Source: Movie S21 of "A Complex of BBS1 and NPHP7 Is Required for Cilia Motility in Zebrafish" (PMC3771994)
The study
The authors inject morpholinos into one-cell zebrafish embryos to knock down bbs1 and nphp7.2, relatives of human genes linked to Bardet-Biedl syndrome and nephronophthisis, and examine development, the embryonic kidney (pronephros) and cilia.

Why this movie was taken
It belongs to a set comparing control, single-knockdown and combined-knockdown embryos in different regions of the pronephric tubule. This one shows the posterior part of the tubule in a living 55 hpf embryo given both morpholinos (caption: zbbs1 0.1 mM + znphp7.2 0.2 mM; the main text gives the two doses the other way round). The transgenic line Tg(βact:Arl13b-GFP) labels cilia with GFP, shown here in greyscale. The embryo was treated with BDM to remove the interfering signal of blood flow and mounted in agarose. Single-panel confocal imaging, 30 frames per second, replayed in real time; 60 frames. Scale bar 10 µm. Cyan arrows, added by the authors and present in the first frame but not the last, point to individual cilia.

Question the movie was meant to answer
How, if at all, do the cilia in this part of the tubule move when both genes are knocked down?

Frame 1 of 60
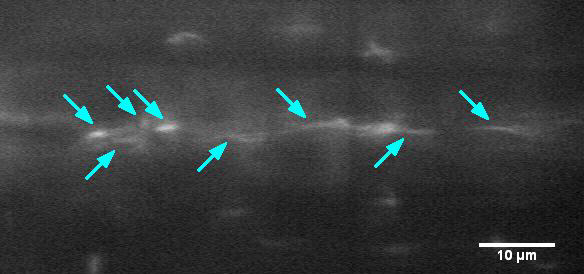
The posterior pronephric tubule is an epithelial tube whose cells extend cilia along a narrow lumen. In normal zebrafish the duct mixes single-cilium cells with multiciliated cells bearing tufts, and the cilia beat in a corkscrew-like wave toward the cloaca (PMC1781496); dynein arms slide the axonemal microtubules, probably at around 20 Hz, the rate measured in the olfactory pit (PMC8393663). Arl13b-GFP marks the ciliary membrane whether or not the cilium beats. Bbs1 belongs to the BBSome, which carries membrane proteins in and out of cilia, while NPHP7 (Glis2) is a zinc-finger transcription factor found mainly in the nucleus (PMC4471195). Neither is a motor, so any beating defect would probably be indirect. BDM blocks muscle myosin and quiets the heart, so remaining movement is less likely to come from the pulse.

These cells have still built cilia. Several lie along the tubule axis in a slender file, some as thin strands roughly 8 µm long, others as short bright segments that may be ciliary bases, tufts or shafts tilted out of focus. A short upright spur, arrowed as its own cilium, stands beside the second bright segment. Sharpness does not show stillness here: in the study's control embryos, vigorously moving cilia also look crisp in single frames. One frame cannot show who is beating.

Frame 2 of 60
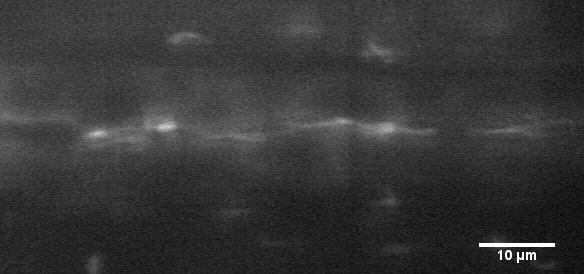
At least some of these cilia are probably moving: within about 33 ms, the shaft at the far right goes from a shallow arch to a flatter, slightly wavy line, its left part shifting by roughly half a micrometre. The upright spur beside the second bright segment also collapses toward that segment, whose left end now glows more strongly where the spur stood apart from it. Signals outside the tubule stay put, so drift of the whole embryo is a poor explanation. Dynein-driven bending is the likely cause, though fluid pushed by a neighbour could also flex a passive cilium.

The bodies of the bright segments hardly move. They may be anchored ciliary bases, stationary cilia or overlapping shafts. The sharp far-right strand is thus mobile, while other equally clear strands hold their place. Two frames cannot show a repeating stroke, and 30 frames per second would alias a normal 20 Hz beat.

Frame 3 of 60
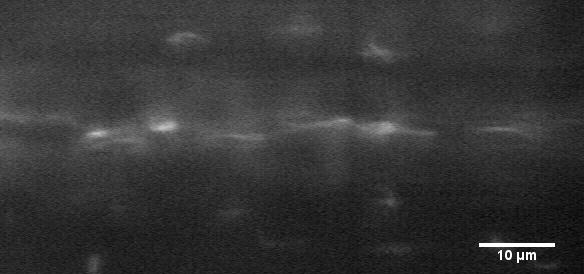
The far-right cilium now bends back: its left part rises again by roughly 0.3 µm, restoring a shallow arch like the one in frame 1. An out-and-back change within about 67 ms fits an actively bending axoneme, in which dynein sliding alternates between opposite sides, better than a one-way push by fluid, although pulsing flow from a neighbour could still rock it. One reversal gives no beat frequency, because faster strokes would alias at this frame rate.

In the left group, the second bright segment lengthens leftward by about 0.6 µm, and no spur stands beside it any more. I earlier said the bright segments hardly move; the left end of this one does change, probably because the shaft that formed the spur has swung down in line with it. Its left neighbour and the mid-file strand stay nearly in place, so the visible movement is uneven among cilia. That could reflect mixed motility after knockdown or simply different orientations and beat phases.

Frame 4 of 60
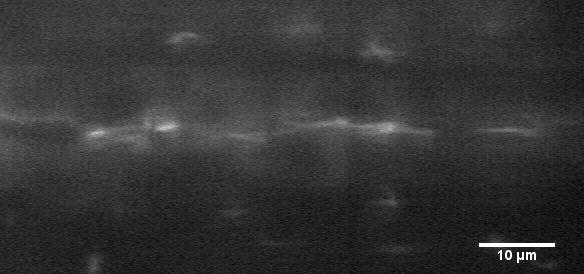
The far-right cilium flattens again, though it goes only part of the way back: its left part drops by roughly 0.1 µm, against half a micrometre in the first step, leaving an almost straight shaft. Changes that alternate in direction over three steps favour dynein-driven bending over a single push by fluid, though pulses from a beating neighbour remain possible. A shape that reverses every 33 ms would fit a beat near 15 Hz, but four frames are too few to measure it, and a faster beat could alias to the same pattern.

In the left group, the second bright segment loses its leftward extension while the upright spur reappears about 1 µm off its axis, so the same shaft has probably swung back up. The mid-file strand shows no clear shift; such a small change could also hide in the noise, so I would not call it motionless. Knockdown has not abolished movement here; whether the stroke is normal remains unclear.

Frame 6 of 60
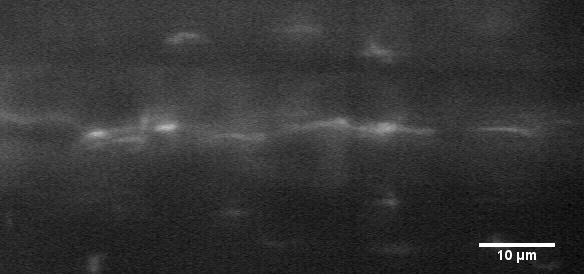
The far-right cilium keeps changing shape, but no longer in a simple two-frame alternation. It bows and blurs in frame 5, then sharpens in frame 6 while still slightly arched instead of returning to the near-straight line of frame 4. That weakens my suggestion of a beat near 15 Hz: the stroke may be faster and aliased, or irregular. The excursions are only a few tenths of a micrometre, so I would not measure amplitude from them.

In the left group, the off-axis haze condenses over both steps into a thin strand between the two bright segments, which hold their positions. Probably a shaft is swinging into focus or pausing near a turning point while neighbouring, anchored parts stay put. The mid-file strand also becomes traceable further left. Signals outside the tubule barely move, so local ciliary bending, driven by dynein or passively by fluid, still explains this better than embryo drift. Whether coordination is impaired remains open.

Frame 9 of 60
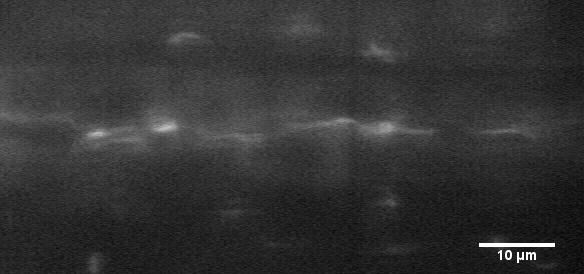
The far-right cilium is probably repeating a bending cycle. Its shaft is long and crisp in frames 6 and 8, but in frames 7 and 9 its left part sits about 0.3 µm lower and its right part blurs. The shaft at the centre of the file switches in step, kinked in 6 and 8 and smoothly arched in 7 and 9. I was too quick to drop the two-frame alternation at frame 6, because it has now continued. It fits a beat near 15 Hz, though a beat near 45 Hz would look the same; a steady 20 Hz beat should repeat about every three frames instead.

Recurring shapes in two cilia strengthen the case for dynein-driven bending over passive rocking, although shared timing could also come from fluid coupling.

In the left group, the upright spur weakens in frame 7 and is gone by 8, while the left end of the second bright segment reaches about half a micrometre further out. One shaft probably alternates between these two positions. The bodies of the bright segments only shift slightly. Both knockdowns leave motility here; stroke quality and fluid transport remain untested.

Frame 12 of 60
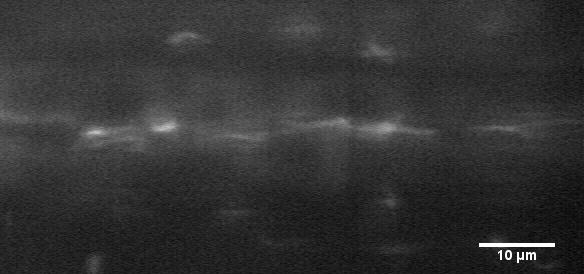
The central cilium is still cycling through the same two shapes: a smooth arch in frames 9 and 11, a blunter, more kinked tip in 10 and 12. A cycle that now spans more than seven frames suggests a sustained beat driven by its own dynein rather than chance rocking, and it still fits roughly 15 or 45 Hz, indistinguishable at this frame rate.

The far-right cilium keeps step with it: its left part is low in 9 and 11 and higher in 10 and 12, a swing of 0.4 to 0.5 µm. Its right part is less regular, hazy in some frames and traceable in others. Two cilia some 20 µm apart switching together could share a similar beat rate or be coupled through the fluid between them.

In the left group, the spur stays absent and the second bright segment keeps its low leftward reach, so this shaft rests in one position while the other two alternate. The first bright segment does not measurably tilt or move. Motility persists, without a visible slowing or stop.

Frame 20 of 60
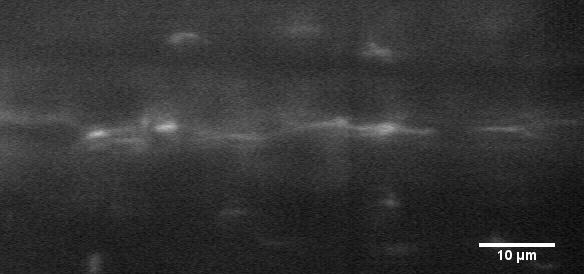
The central cilium is still beating, but its two-frame rhythm loosens. It is kinked in frame 12, mostly smooth in 13 to 15, only slightly kinked in 16 and 17, smooth again in 19 and sharply kinked in 20, so the even/odd pattern weakens and then recovers. The far-right cilium falters over the same stretch, its left part moving by only about 0.1 to 0.2 µm in 13 to 16. My estimate of about 15 or 45 Hz was too tight: the stroke is probably slightly off that, so its phase slides against the exposures, or it varies from cycle to cycle. A rate a little above 15 Hz, not far from a normal 20 Hz, would do this.

In the left group, the spur begins to return in frame 18 and is distinct in 19 and 20, roughly 0.4 s after it was last seen, as the second segment's leftward reach withdraws. A beating shaft may be showing a slowly drifting phase, though a truly slow swing would look similar. The first bright segment stays still. Motility therefore persists after the double knockdown, with cilium-to-cilium timing still unresolved.

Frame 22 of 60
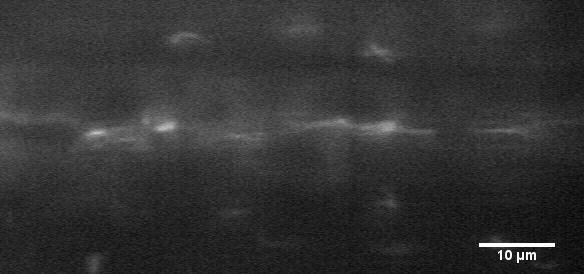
The central cilium completes another out-and-back bend, its kinked tip smoothing into an arch in frame 21 and becoming blunter again by frame 22. That is one more two-frame cycle, too brief to choose between a beat near 15 Hz and a faster, aliased one. The far-right cilium also keeps bending: its shallow arch lengthens and droops toward its right, then flattens into a nearly straight line.

In the left group, the spur beside the second bright segment persists from frame 19 through 22 at almost constant strength, becoming more compact. A shaft beating at 15 or 20 Hz should change more between exposures, so this one is probably slow or paused, or beating so near 30 Hz that the camera almost freezes it. The first bright segment again stays in place. These different behaviours leave open whether the cilia differ in beat rate or only in orientation.

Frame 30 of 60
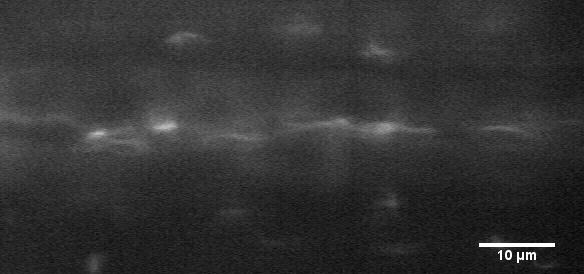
The shaft beside the second bright segment has left its held position, so it was neither permanently stalled nor a fixed spot. Its upright spur is still present in frame 24 and gone in 25; over the next step the segment's left end reaches about half a micrometre further out, and it stays there through frame 30. The soft haze above the segment does not change, so it is probably out-of-focus cilia, not this shaft sweeping. The same replacement of spur by leftward reach occurred around frames 7 to 9. One shaft probably switches between two positions within one or two frames and holds each for several. That could be a true pause-and-flick near 2 Hz, or a fast beat close to 30 Hz whose phase drifts past the exposures.

The cilia further along the file also keep bending: the central one is kinked in frames 26, 28 and 30 and smooth in 27 and 29, and the far-right one alternates by 0.3 to 0.5 µm in most steps. Between the left bright segments, faint strands blur and then sharpen, probably overlapping shafts. Motility persists without visible decline over this second.

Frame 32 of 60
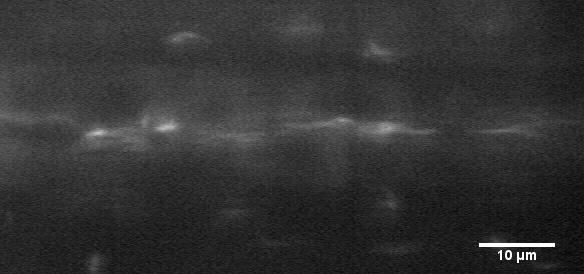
The shaft beside the second bright segment has come back into its upright position. Its leftward reach starts to withdraw in frame 31, and a distinct spur stands apart from the segment in frame 32, about 13 frames after the spur returned in frame 19; the return before that took about 15 frames. A third visit at a similar spacing, roughly 0.43 to 0.5 s, argues against chance drift through focus or random twitching. It fits either a true swing a little above 2 Hz or a dynein-driven beat near 28 or 32 Hz whose phase slides past the exposures. Nothing here favours one over the other: in the study's control embryos moving cilia stay crisp in each frame, so haze near this shaft does not mark a fast beat.

The strands between the two bright segments blur, while the far-right cilium drops by about 0.4 µm over the two steps, from a shallow arch to nearly straight. Bending therefore continues in several cilia after the double knockdown, and at least one recurs at a fairly regular interval.

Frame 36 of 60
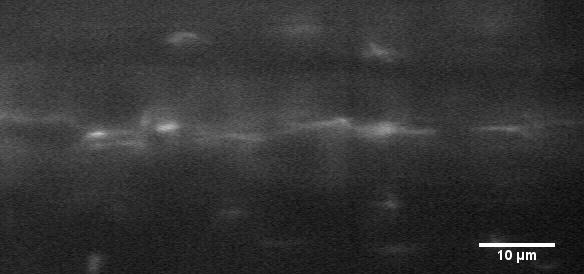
The shaft beside the second bright segment holds its upright position through frame 36, its spur almost unchanged in strength and only slightly different in shape. This hold of at least five frames resembles the visit that began in frame 19, but the first visit, around frames 4 to 7, was shorter. The return time is therefore more regular than the time spent there. A cilium that pauses at one end of its stroke and then flicks over would do this, as would an aliased fast beat whose rate wanders slightly.

The far-right cilium keeps bending, longer in frames 33 and 35 and more compact in 34 and 36, though its left part drops clearly only in 35. The central one smooths in 34 and 35 and is blunt-tipped again by 36. Both probably continue dynein-driven bending, each with its own timing. The body of each bright segment barely shifts, as an anchored part would.

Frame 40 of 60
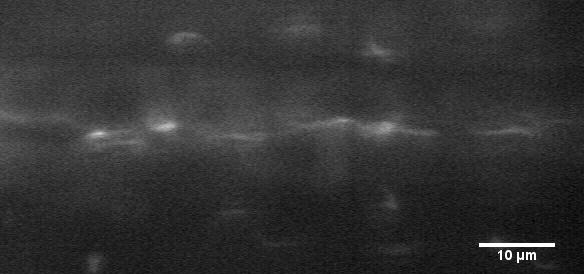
The shaft beside the second bright segment finally leaves its upright position, and it does so abruptly. Its spur keeps full strength through frame 39, then vanishes in a single 33 ms step as the segment's left end reaches out again in frame 40. It held for about eight frames, against about six on the visit from frame 19 and four on the first, so the dwell is uneven. A long hold ended by a quick change is not a smooth slow swing. Either the shaft truly pauses and then flicks over, or a fast dynein-driven beat is changing its rate slightly, so its phase slides unevenly past the exposures.

Between the bright segments, a strand blurs in frames 37 and 38, then resolves into two strands by frame 40, probably overlapping shafts. The central cilium is blunt-tipped in 36, 37 and 39 but smoother in 38 and 40, while the far-right one ends longer and wavier. Motility continues after double knockdown, but these shapes give no measure of coordination or flow.

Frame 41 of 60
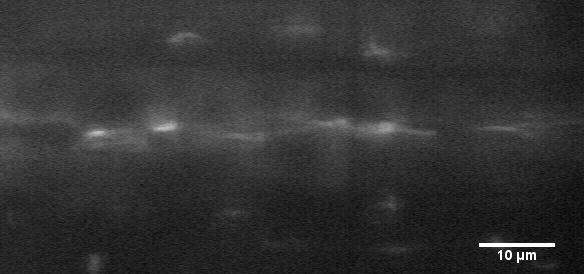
The far-right and central cilia each go through another bend within this single 33 ms step, so motility in the double-knockdown tubule is continuing. The far-right shaft, long and wavy in frame 40, rises by about 0.4 µm and keeps only a short, flatter sharp stretch, its right part fading into haze as that portion probably sweeps through the exposure or out of focus. The central cilium goes from a smooth arch back to a blunt, kinked tip.

Between them, the tapering end of the bright shaft barely moves. A pulse of fluid along the lumen might be expected to rock it too, which modestly favours each cilium bending by its own dynein, though a stiffer or differently oriented shaft could resist such a push.

In the left group, the two strands between the bright segments blur together again while the segments hold their positions. One step adds nothing to the beat-rate question.

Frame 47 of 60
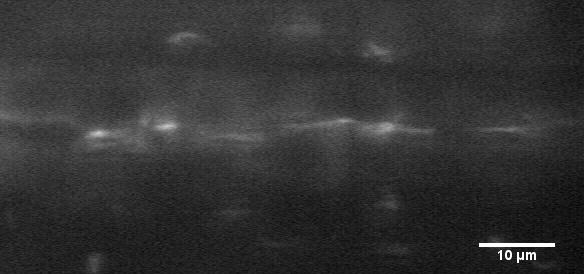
The shaft beside the second bright segment returns to its upright position close to schedule. Its spur begins to form at frame 45 and is distinct by 46, about 13 frames after the return in frame 32. The length of each visit varies, but the return time nearly holds: about 15, 13 and 13 frames.

The approach also repeats: the segment's left end reaches outward in frames 41 to 43, then withdraws from 44 as the upright spur forms, as it did around frames 2 to 4. Spur and reach replace each other, so they are probably two positions of one shaft. Such a recurring bend points to dynein-driven motion rather than random rocking, either truly near 2.3 Hz or aliased from about 28 or 32 Hz.

The far-right cilium breaks its two-frame alternation: its left part climbs by about half a micrometre from frame 43 to 45, stays up in 46 and eases back in 47. The central one ends as a smooth, sharp arch after uneven switches. These different apparent timings suggest that each cilium keeps its own beat after double knockdown.

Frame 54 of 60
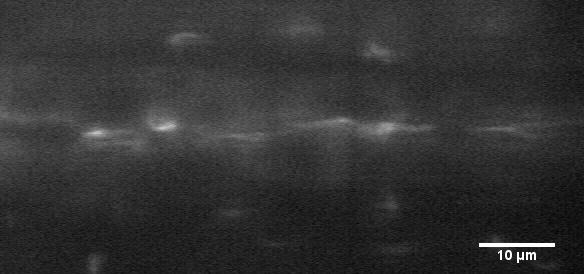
The shaft beside the second bright segment leaves its upright position and goes through the rest of its cycle. Its spur shrinks to a small spot by frame 49, is lost by 50, and by 54 the segment has a short, hooked leftward extension. Reach has followed spur before, around frames 8, 25 and 40, so the same cilium probably repeats one dynein-driven bend, whether truly slow or fast and aliased.

The bright shaft just right of the central cilium also changes: from frame 48 to 54 its tapering end sits roughly 0.2 to 0.4 µm above its usual line. It has been among the steadier shafts, so this looks like a slower bend or a push from moving neighbours.

The central cilium is smooth in 47, 49, 52 and 54 and kink-tipped in 48, 51 and 53: two-frame cycles with one slip. That is roughly 13 Hz, or equally about 17 Hz once aliasing is allowed, which would be near the normal range. The far-right cilium's low, longer phases fall on 51 and 53, so it has slipped too. Beating continues after double knockdown; fluid transport remains untested.

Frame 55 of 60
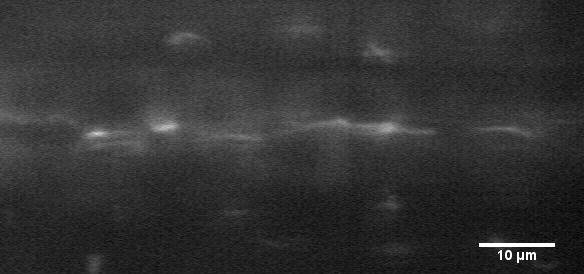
The bright shaft just right of the central cilium swings back down. Its tapering end drops by roughly half a micrometre within 33 ms, ending the raised position it had held since about frame 48, and its thin line becomes more continuous. At frame 41 I used the stillness of that end to argue against fluid rocking; now that it moves while its neighbours do, that argument is weaker, and fluid coupling remains possible alongside each cilium's own dynein.

The central cilium goes from a smooth arch to a kinked tip, as in its earlier cycles. The far-right cilium sharpens from a hazy line into a longer arch that droops at its right. In the left group, the hook at the second bright segment's left end straightens, leaving a slightly longer segment in its low position, with no spur. Several cilia therefore remain motile after double knockdown, but one step does not show whether their timing is coordinated.

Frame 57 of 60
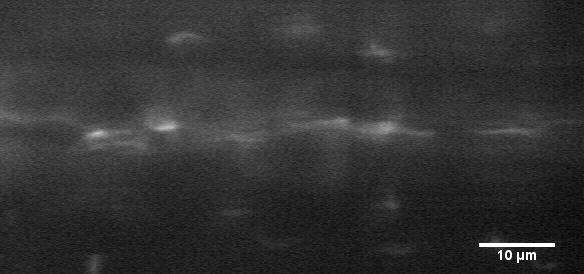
The central cilium completes another bending cycle, its kinked tip partly smoothing in frame 56 and turning blunt again by 57. The kinked phase has therefore fallen on odd frames since 51, a short run that still fits either a beat near 15 Hz or a faster, aliased one. The far-right cilium loses its sharp right part to haze in 56, then returns as a long shaft, lower and straighter than the drooping arch of 55, so its stroke does not repeat exactly at this sampling. The bright shaft beside the central cilium settles about 0.2 to 0.3 µm below its usual line, overshooting after its drop.

In the left group, the haze between the bright segments sharpens by 57 into two strands, much as in frame 40, probably overlapping shafts coming into focus. The second segment's leftward reach withdraws in 57, but no distinct spur has formed. If the roughly 13-frame return holds, one should appear around frame 58. The mid-file strand varies in clarity but does not measurably shift, so I cannot say that it beats. Motility continues in the double knockdown.

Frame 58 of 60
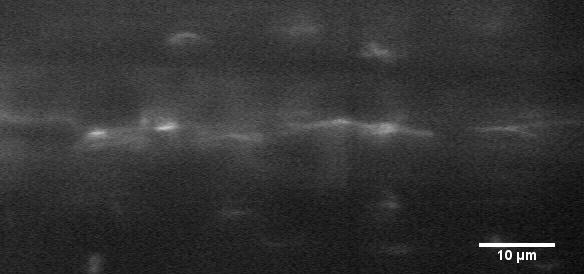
The shaft beside the second bright segment is returning to its turning point, close to the time predicted. The faint gathering at the dome's left edge in frame 57 condenses into a small upright spot about 2 to 3 µm left of the segment's centre. The last return began to form at frame 45, so the spacing is again about 13 frames. This fifth visit strengthens the case for a sustained, dynein-driven rhythm over random rocking, but it still cannot separate a true swing near 2.3 Hz from an aliased beat near 28 or 32 Hz.

The two strands between the bright segments blur together in the same step, while the segments stay in place apart from a slight flattening of the first, as anchored parts would. The central cilium smooths into an arch again, the far-right one bows and fades toward its right, and the mid-file strand sharpens. Several cilia therefore remain motile after double knockdown; whether they move fluid normally is not shown.

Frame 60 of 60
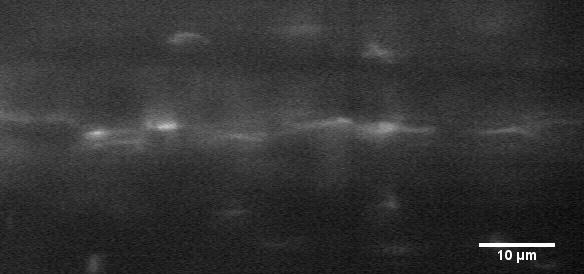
The cilium beside the second bright segment does not hold its upright position as it did on earlier visits. Its spur softens in frame 59 and by 60 has merged into a leftward reach of the segment. The return at frame 58 came on time; only the stay was short, two frames against four to eight. Reach replaced spur after each earlier visit too, so this still looks like one shaft moving between two positions with uneven pauses.

The other cilia keep moving: the central one stays smooth in 59 and only partly changes in 60, slipping from its two-frame cycle, and the bright shaft beside it rises again by about 0.4 µm.

Over two seconds, several posterior cilia remain motile after double knockdown, probably through their own dynein, but their strokes are small. In the study's posterior control movies, cilia sweep across much of the lumen: shafts typically range over about 1.3 µm, and over 2 to 3 µm in the most active places, against about 0.4 and 0.8 µm here. The double knockdown therefore shows greatly reduced bending rather than full arrest. Because 30 frames per second aliases fast beating, frequency, coordination and fluid transport remain unproven.

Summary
In the posterior pronephros, tubule cells extend motile cilia into a narrow lumen. Dynein slides axonemal microtubules to bend each shaft, and beating normally helps drive fluid toward the cloaca. With bbs1 and nphp7.2 both knocked down, the cells still carry Arl13b-positive cilia along the lumen. Over 0–1.97 s, several change shape repeatedly while signals outside the tubule stay nearly fixed, so embryo drift is unlikely. The central cilium switches between an arch and a kinked tip, often every two frames but with slips. The far-right cilium moves up and down by 0.3–0.5 µm, in step with the central one through frame 12 and less regularly later. In the left group, an upright spur beside the second bright segment appears near 0.10, 0.60, 1.03, 1.47 and 1.90 s, and between visits the segment's left end reaches outward instead. The bright shaft beside the central cilium rises from about frame 48 to 54, then drops. The bodies of the bright segments and the mid-file strand stay in place. Movement is small and does not visibly decline. Dynein probably drives it, although fluid coupling could contribute.

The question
Answered for the size of movement, not for its rate. Some cilia still move after double knockdown: the central cilium (frames 4–12, 47–54), the far-right cilium (frames 1–4, 40–41) and the left-group spur (absent in 9, present in 20, 36 and 47). But bending is greatly reduced compared with the study's posterior control movies at the same scale and frame rate. There, cilia form deep waves; the ciliary signal at one place along the tubule typically ranges over about 1.3 µm, and over 2–3 µm in the most active places, against about 0.4 and 0.8 µm here. Motion more than 1 µm across the lumen occupies about 60–90% of the tubule's length in controls and about 5% here. A lower-dose nphp7.2 single knockdown also moves far more (about 1.7 and 2.9 µm). These are single embryos in one focal plane, so the comparison shows a large difference but not how variable it is. Beat rate and fluid transport are not measured.

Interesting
1. The defect visible here is in stroke size, perhaps more than in rate. The central cilium's apparent rate is about 13.4 Hz and the far-right one's about 11.4 and 13.4 Hz, which sampling cannot tell from about 16.6 and 18.6 Hz, near a normal 20 Hz. A cilium could thus beat at nearly normal speed yet bend too little to move fluid. Confidence is high for the small stroke, low for the rate. Imaging at several hundred frames per second, in knockdown and control, would settle it.

2. The left-group spur returns after about 15, 13, 13 and 13 frames, holds for two to eight, and changes over in one or two. Spur and leftward reach replace each other, so they are probably two positions of one shaft based at the second bright segment. It could be a weakened cilium that pauses and flicks near 2.2 Hz, or a beat near 28 or 32 Hz aliased by the camera. Confidence in recurrence is high. Recording the same cilium at two frame rates would shift an aliased period but leave a real one unchanged.

3. The bright segments stay put beside moving shafts. They may be bases, tufts of multiciliated cells (known in the duct, PMC1781496) or immotile cilia, which would suggest cell-to-cell variation in knockdown. Confidence is low. A basal-body marker with fast volumetric imaging would identify them; tracking injected beads or dye would show whether the remaining movement transports fluid.

